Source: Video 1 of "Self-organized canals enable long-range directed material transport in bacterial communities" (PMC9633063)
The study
The authors grow Pseudomonas aeruginosa PA14 colonies on soft nutrient agar plates (M9DCAA medium) and use microscopy to study how cells and materials move within the colonies. They compare wildtype with mutants lacking flagellar motility, type IV pilus motility, or both.

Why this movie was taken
It is part of the first description of cell movement inside colonies. The strain is the pilB-knockout mutant (PA14 ΔpilB, 'non-piliated'), which lacks type IV pilus motility but keeps flagellar motility. It is a single greyscale panel showing part of one colony. No fluorescent marker is mentioned; the imaging is probably phase contrast, the method given for similar recordings, but the caption does not say so. The printed clock runs from 0.000 s to 6.350 s over about 254 frames, so roughly 0.025 s per frame. Scale bar 100 µm. The age of the colony and the position of the field within it are not stated.

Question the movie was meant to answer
How do cells move in this part of the colony, and is the movement the same across the field?

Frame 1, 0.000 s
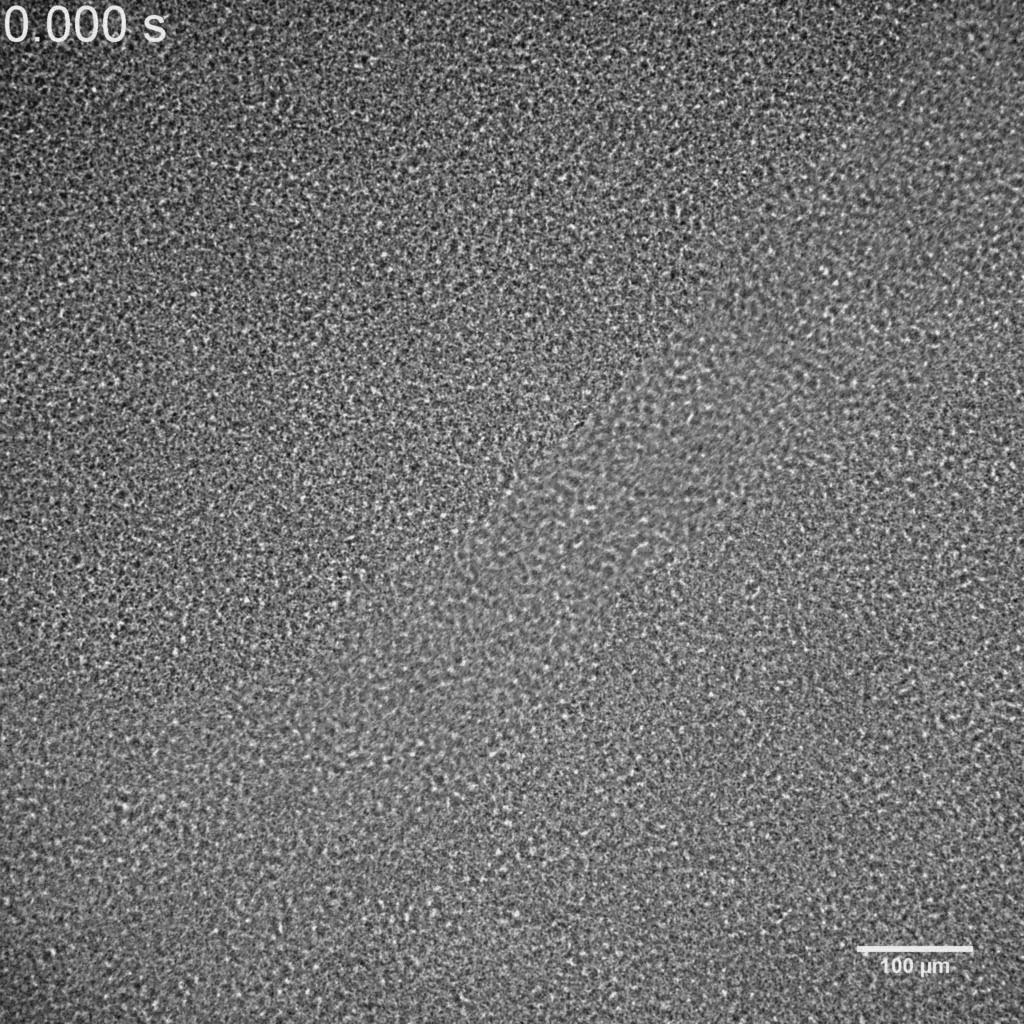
This is a living layer of *Pseudomonas aeruginosa* PA14 on soft, wet agar: rod-shaped cells, each a micrometre or so wide and a few long, packed in a fluid film drawn partly from the gel. Wild-type cells swim with a single polar flagellum and crawl by extending and retracting type IV pili. Without PilB, the ATPase that drives pilus extension, these cells cannot twitch, so any movement here must come from flagella, from growth, or from fluid carrying cells along. Swimming typically runs at tens of µm/s with individual headings, whereas flow would carry neighbours together. *P. aeruginosa* also secretes rhamnolipid surfactants, known from other work to spread liquid films. The 25 ms frame interval is suited to telling these apart.

The colony is already not uniform. Dense cells give a fine, crisp grain on both flanks, but between them runs a diagonal band, roughly 100–150 µm wide at mid-field, where the grain is softer and coarser, with some short curved streaks. Its border is sharp on one side near the centre and fades toward both ends. Cells in the band may be moving fast enough to smear during the exposure, or the layer there may differ in depth, density or focus. One frame cannot show motion or its direction.

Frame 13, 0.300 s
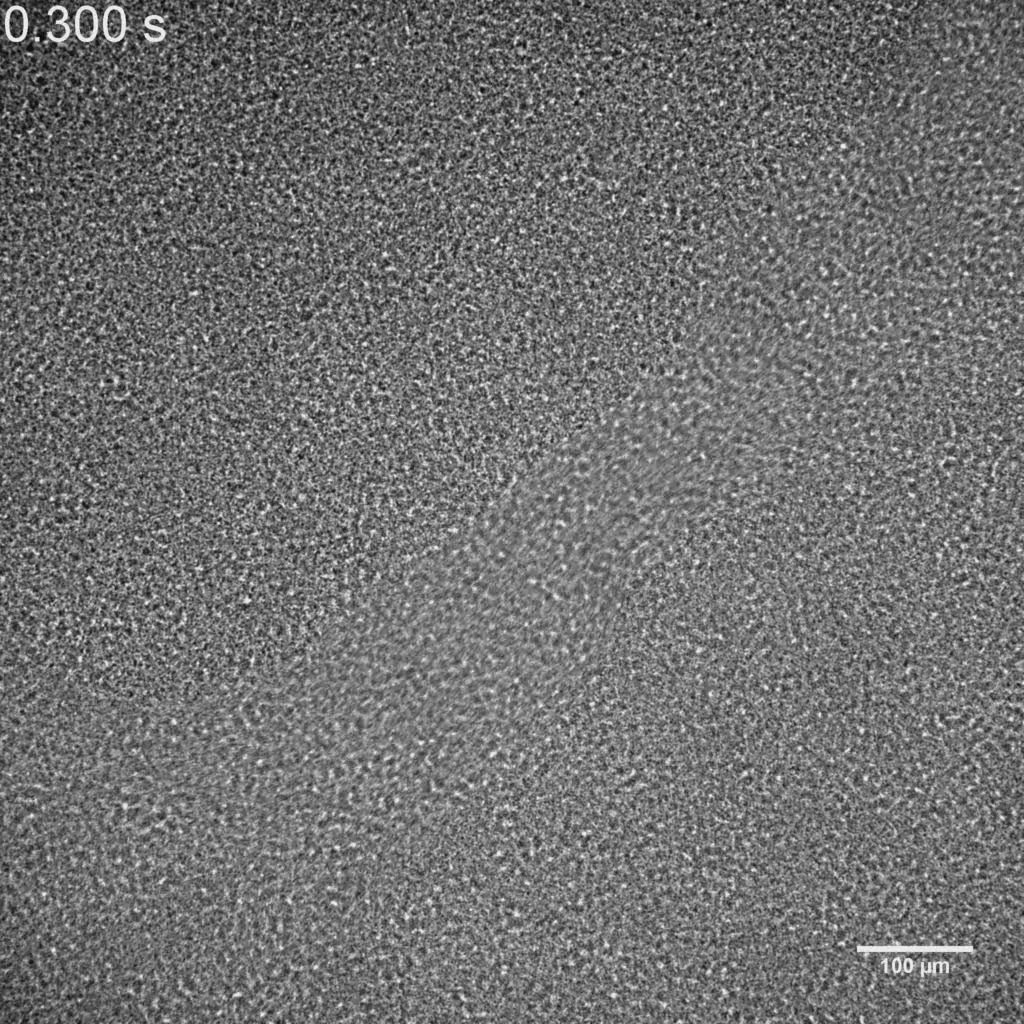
The cells in the band stream together along its length, from one end of the field, through a narrow middle stretch, toward the end where the band bends and broadens. They travel at roughly 260 µm/s in the middle of the narrow stretch and about 200 µm/s nearer the two ends, well above the runs of about 60 µm/s tracked for swimming *P. aeruginosa* (PMC6759568). The grain inside the band is drawn into streaks parallel to this course, so motion smear rather than depth or focus explains its softer texture.

One shared heading at this speed fits a fluid current carrying cells better than individual swimmers. Pilus-driven twitching is ruled out by genotype. The driving force is not visible; a pressure difference, or one in surfactant concentration, is possible.

The flanking cells are far slower but not still. They creep at about 5 µm/s on the side with the sharper border and 7–10 µm/s on the other, each mainly toward the stream. Because the two flanks move in different directions, drift of the plate alone cannot explain it. They may be drawn toward the current or settling after a disturbance; the frames do not say which.

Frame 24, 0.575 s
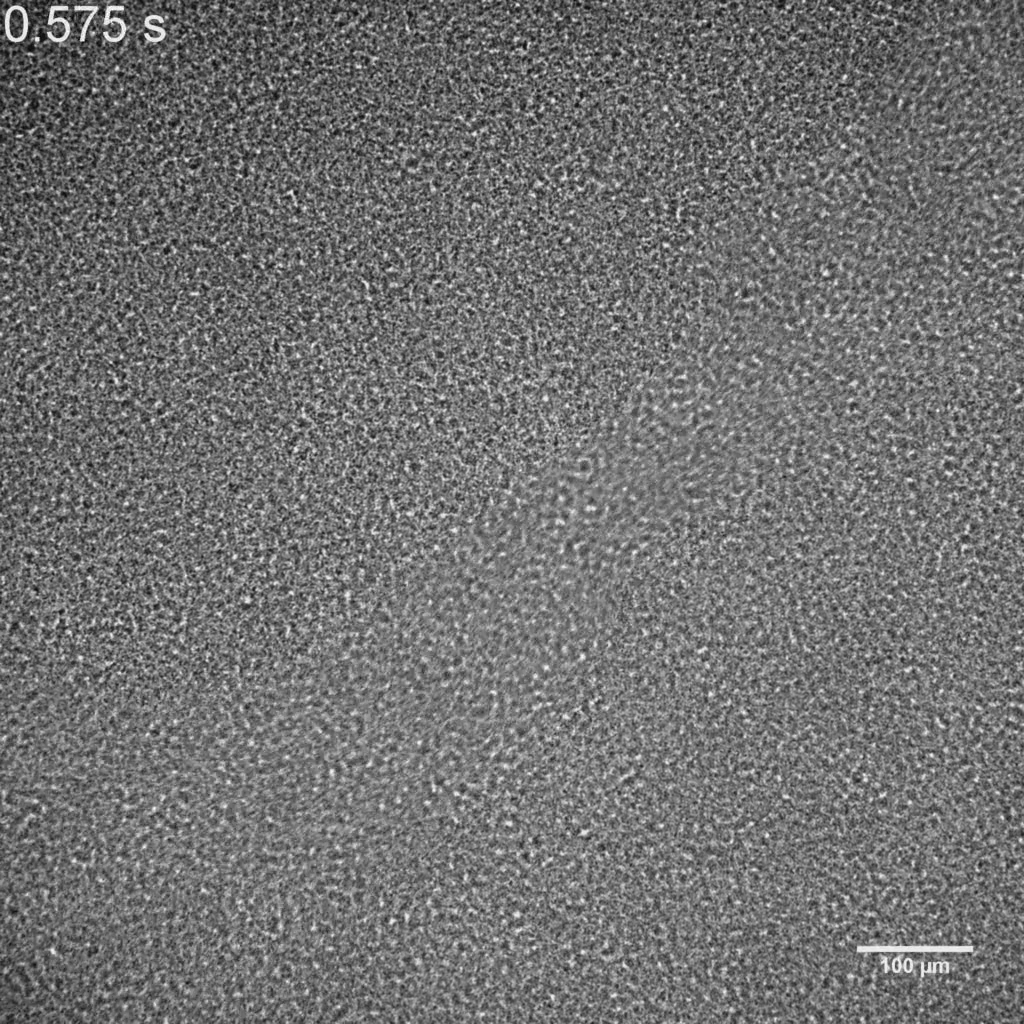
The stream keeps running in the same course, so it behaves like a confined channel rather than a passing burst. Across the narrow stretch its speed has a rounded profile, fastest at about 300 µm/s in the centre and falling to a few tens of µm/s over about 30–50 µm at the sharper bank. That is how a viscous fluid dragged by its banks would move. Beyond it, the flanking cells only creep, so crowding or matrix probably lets them resist the drag.

The streaks, some around 10 µm long, are consistent with this speed: a cell at 300 µm/s moves about 7 µm in the 25 ms between frames, the most that one exposure could record. Some streaks may still be neighbouring cells lined up.

Bright spots that keep their places are a poor guide to stillness here. They occur inside the stream as well as on the banks, so they may be cells stuck on the gel beneath a moving layer, or a fixed texture in the light path. Streaking comes and goes without a steady trend.

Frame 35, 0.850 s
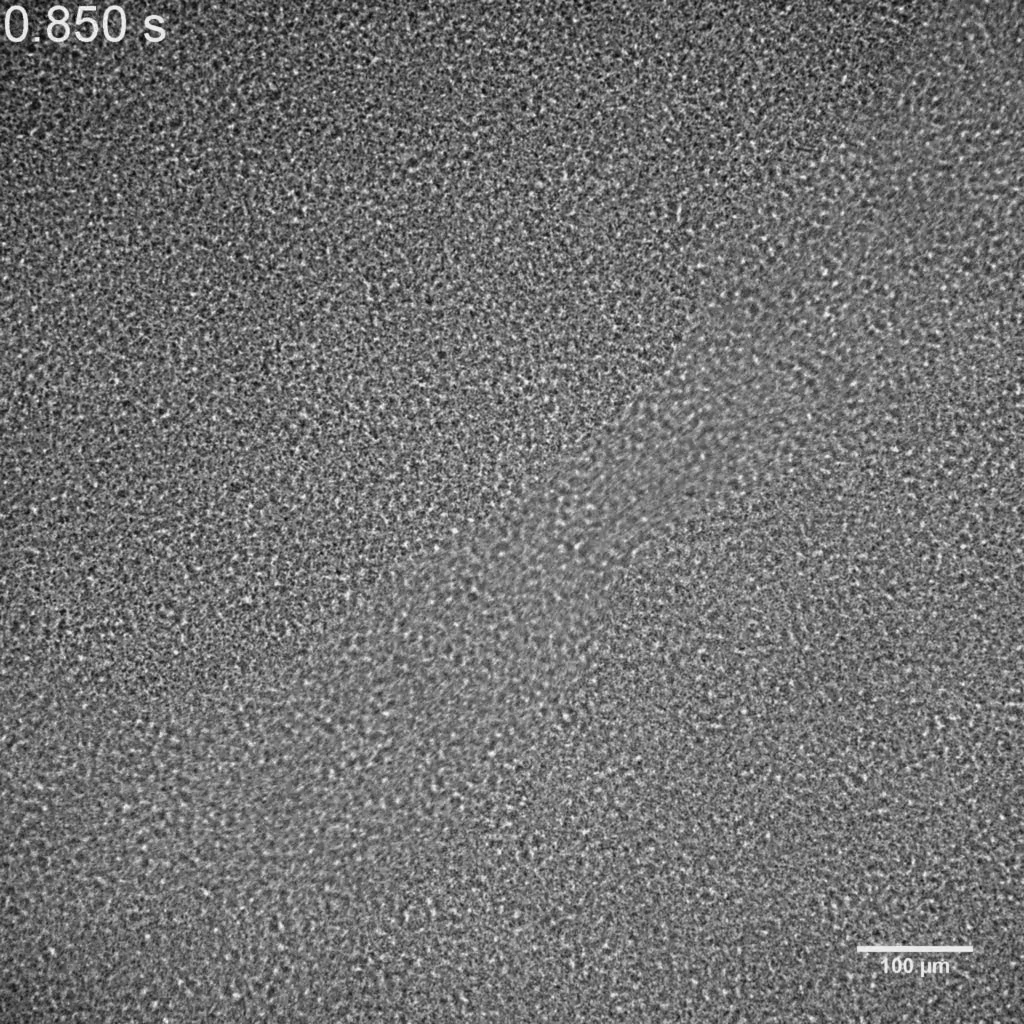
The stream continues along the same course, so the colony has sustained this flow for 0.85 s. Its centre runs near 300 µm/s in the narrow stretch, and its sharper bank has not worn back. Since slow banks and fast stream are seen in the same exposures, the streaking belongs to the cells and not to a shaking stage.

The cells also turn with the channel. Where it bends and broadens downstream they fan out, one margin following the sharper bank as it swings away and the other following the opposite flank. This is expected if they are carried by fluid that the banks steer; independent swimmers would show more mixed headings.

The opposite flank is more restless than the sharper bank. Its cells creep toward the stream at about 7–10 µm/s, against about 5 µm/s or less on the sharper side, and much of their pattern is exchanged within a few tenths of a second. They may be more loosely held, so that both slow drift and local jostling are possible there.

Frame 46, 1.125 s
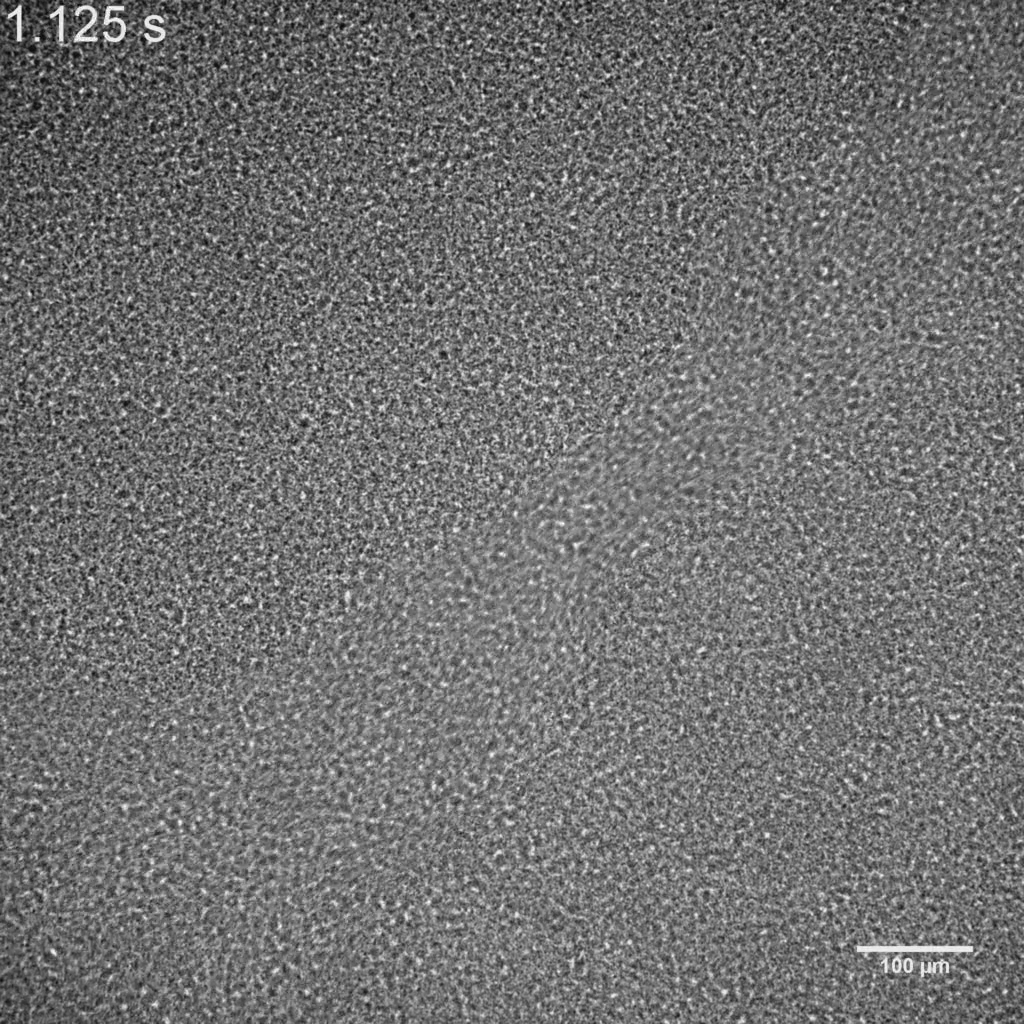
The stream persists with no clear change in course, so the colony has now sustained it for more than a second. In the centre of the narrow stretch the cells travel at roughly 300 µm/s, about 7–8 µm every 25 ms. That is more than the distance between many neighbours, which is why single cells are hard to match by eye, although whole groups of them share one displacement. Speed does not depend on streak length here, so this supports the smear estimate.

Cells in the sharper bank still creep, at about 3 µm/s, roughly a hundredfold slower than the centre of the stream. The opposite bank creeps at about 6–7 µm/s, and its finer grain still meets the streaked cells along much the same line.

A flow this fast and steady, running from the far end toward the broad end, probably needs a sustained pressure or surfactant gradient along its course. The driver cannot be read here.

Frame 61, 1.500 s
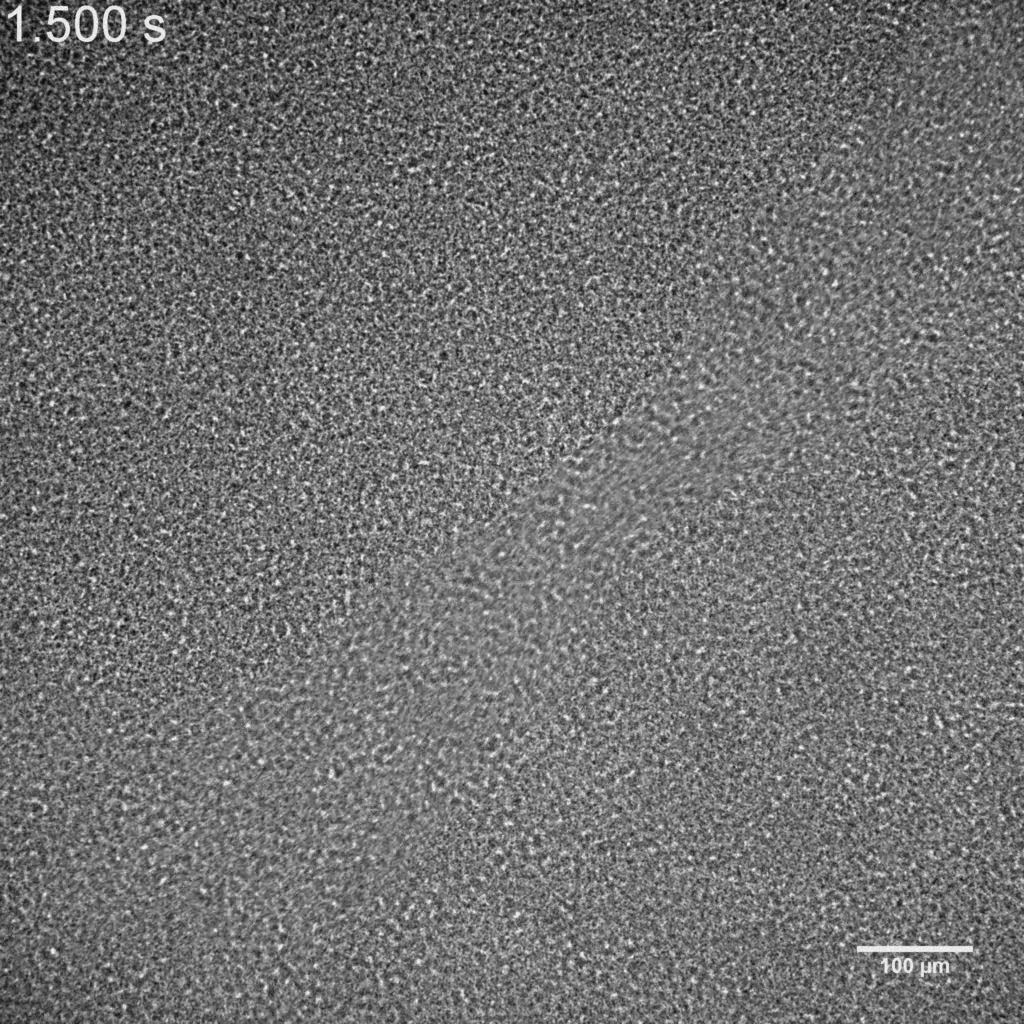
The stream holds its course through 1.5 s, so the colony still appears to be moving cells along an established channel. The banks, meanwhile, are quieting: the sharper bank has slowed from about 5 µm/s at the start to about 3 µm/s or less, while the opposite bank still creeps at about 6–7 µm/s.

The cells slow where the channel broadens. Their top speed is about 300 µm/s in the narrow stretch, where the moving zone is roughly 130–145 µm wide, and about 200 µm/s downstream, where it is nearer 200 µm. Width and speed trade off roughly as they should if the same volume of fluid passes through a layer of similar depth, which fits carried cells. Stronger streaking in the narrow stretch agrees with this, although streaking varies between frames. Toward the broad end the cells also fan apart, as a current does when it leaves a constriction.

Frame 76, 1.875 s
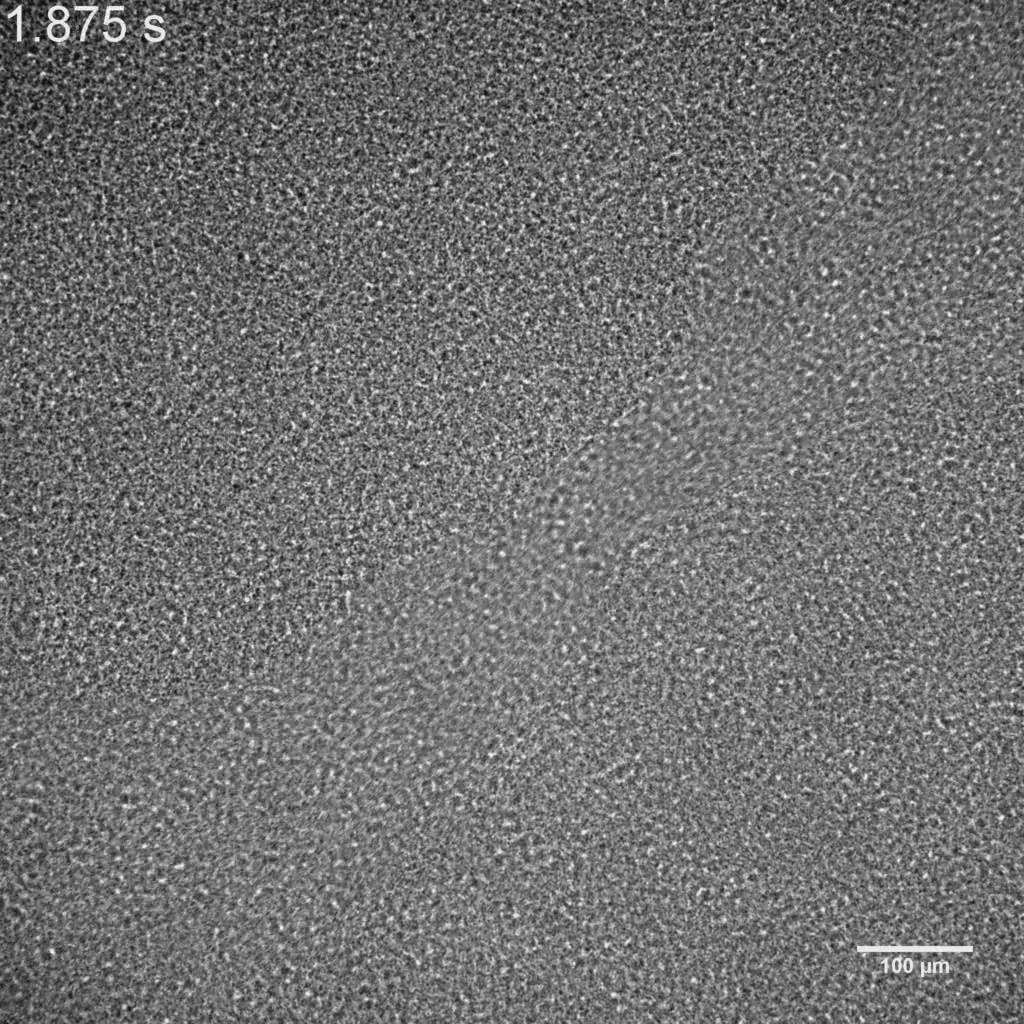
The stream keeps carrying cells along the same channel through 1.875 s with no lasting shift in course, so whatever drives it has not visibly weakened. The sharper bank has slowed to a creep of about 1–2 µm/s, and the opposite bank to about 4–6 µm/s, so the bank beside the sharper border still resists the shear.

Streaking alone is too variable to map speed. Fine streaks along the flow now show in the broad stretch, while many cells in the narrow stretch look like rounder spots, yet the centre still runs near 300 µm/s where narrow and 200 µm/s where broad.

Within the stream, some cells move much more slowly than the fast ones at the same place, and a bright spot toward the broad end stays put. The flow is probably layered, with slower cells near the gel and some perhaps stuck on it, although a fixed texture in the light path could also give the stationary spot.

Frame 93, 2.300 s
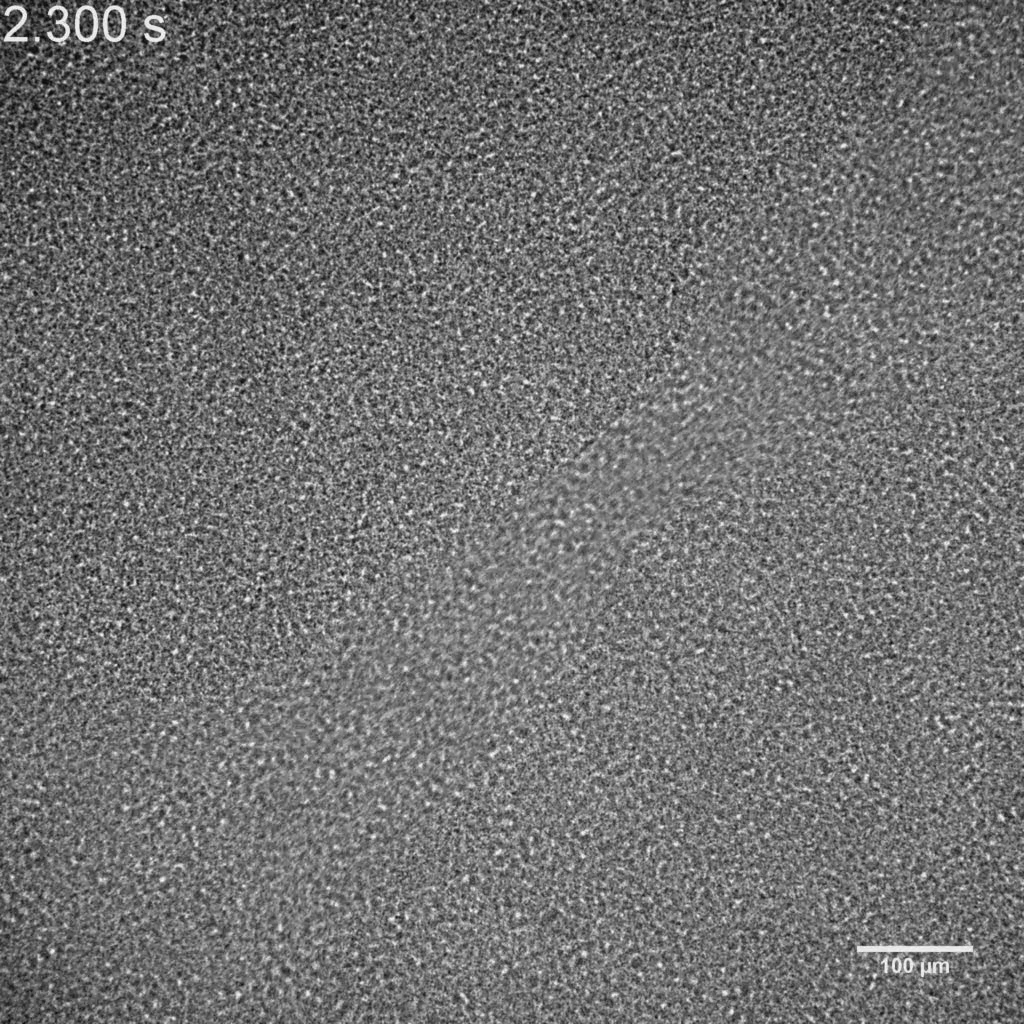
The stream still runs in its established channel through 2.300 s, at about 300 µm/s in the narrow stretch, so the drive has not visibly failed. Along the sharper bank its edge keeps its line from the narrow stretch to the broad end.

Toward the broad end, the moving zone has begun to draw in from the other side. Its margin against the opposite flank has moved inward by roughly 15 µm, while the centre still runs at about 200 µm/s. Cells at that loose margin are therefore slowing or settling rather than the whole current weakening. The opposite bank is calming as well, its creep down to about 4 µm/s from 7–10 µm/s at the start, so both changes may reflect one relaxation of that flank.

An elongated bright cell or small clump on the sharper bank, recognisable for most of this interval, is hard to find at the end. It may have loosened, turned or left focus; the edge of the bank shows no clear erosion.

